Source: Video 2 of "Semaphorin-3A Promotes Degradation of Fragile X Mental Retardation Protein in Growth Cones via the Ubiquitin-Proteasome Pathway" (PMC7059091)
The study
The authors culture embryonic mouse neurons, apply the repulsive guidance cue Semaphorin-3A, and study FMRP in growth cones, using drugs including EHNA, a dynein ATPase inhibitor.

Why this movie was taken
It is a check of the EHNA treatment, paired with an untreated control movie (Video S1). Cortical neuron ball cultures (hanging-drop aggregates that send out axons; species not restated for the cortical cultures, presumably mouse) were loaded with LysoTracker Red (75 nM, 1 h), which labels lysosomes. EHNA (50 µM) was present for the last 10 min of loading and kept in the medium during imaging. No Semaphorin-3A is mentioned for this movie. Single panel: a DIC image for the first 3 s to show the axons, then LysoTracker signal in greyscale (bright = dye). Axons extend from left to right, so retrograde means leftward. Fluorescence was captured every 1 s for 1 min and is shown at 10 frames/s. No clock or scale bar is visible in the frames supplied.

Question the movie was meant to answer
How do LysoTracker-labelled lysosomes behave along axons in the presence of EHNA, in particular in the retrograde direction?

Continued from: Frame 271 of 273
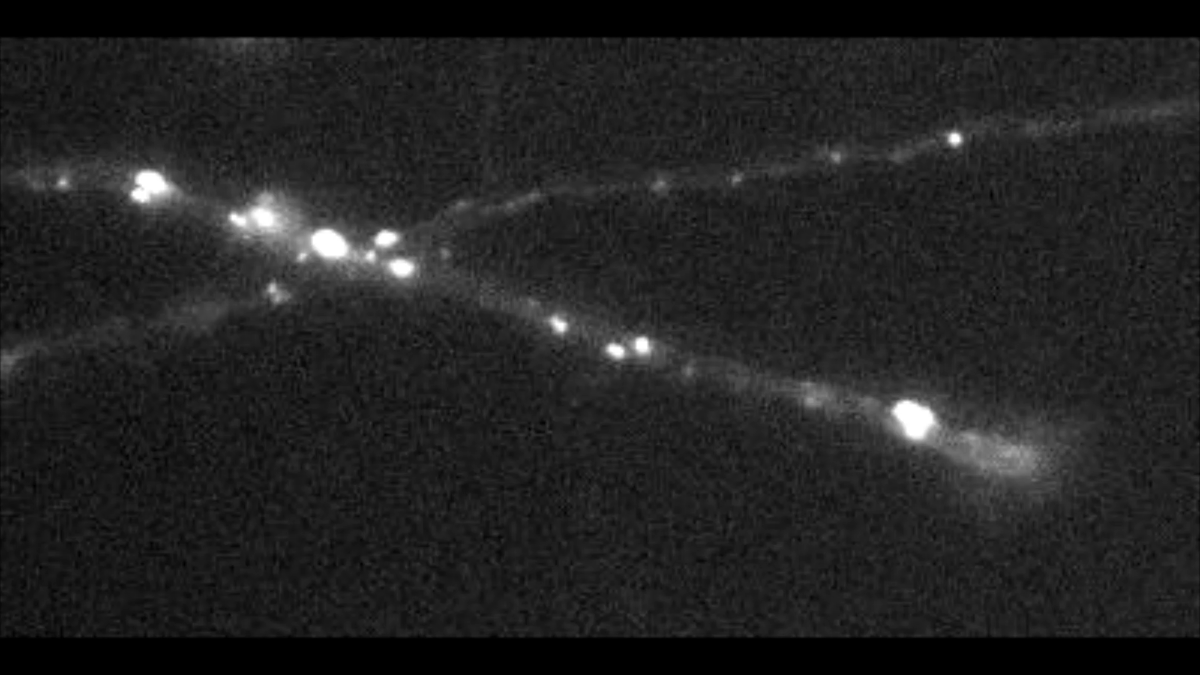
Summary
In axons generally, kinesins carry organelles outward and dynein carries maturing acidic compartments back toward the soma. The opening DIC view (frames 1 to 90) is one held snapshot of a thick, probably bundled process with an intact growth cone and thinner crossing neurites. LysoTracker follows from frame 91, taken as 0 s. Three movie frames then span about 1 s.

Acidic organelles sit mainly in varicosity-like thickenings, in a large round body on the shaft and just behind the growth cone. Over the first 11 s most stay parked. By 17 s (frame 142) several creep outward. From about 18 s a dim organelle in the proximal shaft runs slowly toward the ball until 33 s, turns outward, then runs back again from about 43 s and reaches the rearmost doublet near 53 s (frame 250). Bright organelles only shuffle, and the midshaft gap opens and then partly closes. This fits motors pulling weakly on tethered or crowded cargo, with recoil or axon deformation as alternatives for the shortest steps.

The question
Largely answered for this axon. In EHNA, bright LysoTracker-labelled organelles stay put or shuffle locally, and retrograde travel is rare, slow and limited to dim organelles. The farthest went about six organelle widths net in the minute, in two runs of about four widths each at roughly a quarter to 0.4 width per second (compare frames 142, 190, 223 and 250). A dim punctum on the crossing neurite first moved outward, then drifted back about four widths from 28 to 60 s. The blurred spot that steps back at frames 142 and 241 moves within the round body and should not be counted as transport.

In the untreated control movie (Video S1), where isolated puncta are about the same size, one shaft organelle travels retrogradely about 18 widths during the minute and another about eight in some 15 s; many others stay parked there too. Pausing alone is therefore not a drug effect, but long retrograde runs are missing here. Incomplete dynein inhibition fits. One field per condition cannot exclude differences between cultures; more axons, a distance scale and the same axons before and after EHNA are needed.

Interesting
First, the organelles that still travel backward are dim ones, while bright deposits never leave. Small cargo may need fewer working motors, or may simply be less crowded or tethered. Low confidence, from two or three organelles; track cargo by size across several EHNA doses.

Second, the rearmost doublet's members slide past each other without dispersing (209 to 271). They could be tethered, confined in a varicosity or carried in separate bundled axons. The relative motion is clear, its cause is not; sparse membrane labelling and super-resolution imaging would separate these. Simple stretching of the shaft does not explain the late shifts generally: the inner midshaft organelle moves distally while the two just ahead of it move back.

Third, long outward runs are missing too, although the control has one of about 19 widths. Lowering either dynein or kinesin-1 activity often leaves cargo largely static in both directions [PMC11996680], so EHNA may arrest kinesin cargo through motor coupling; it also inhibits adenosine deaminase and PDE2 [PMC2592762], and few mobile lysosomes is the simpler alternative. Low confidence; compare another dynein inhibitor, selective PDE2 or deaminase blockers, and washout.

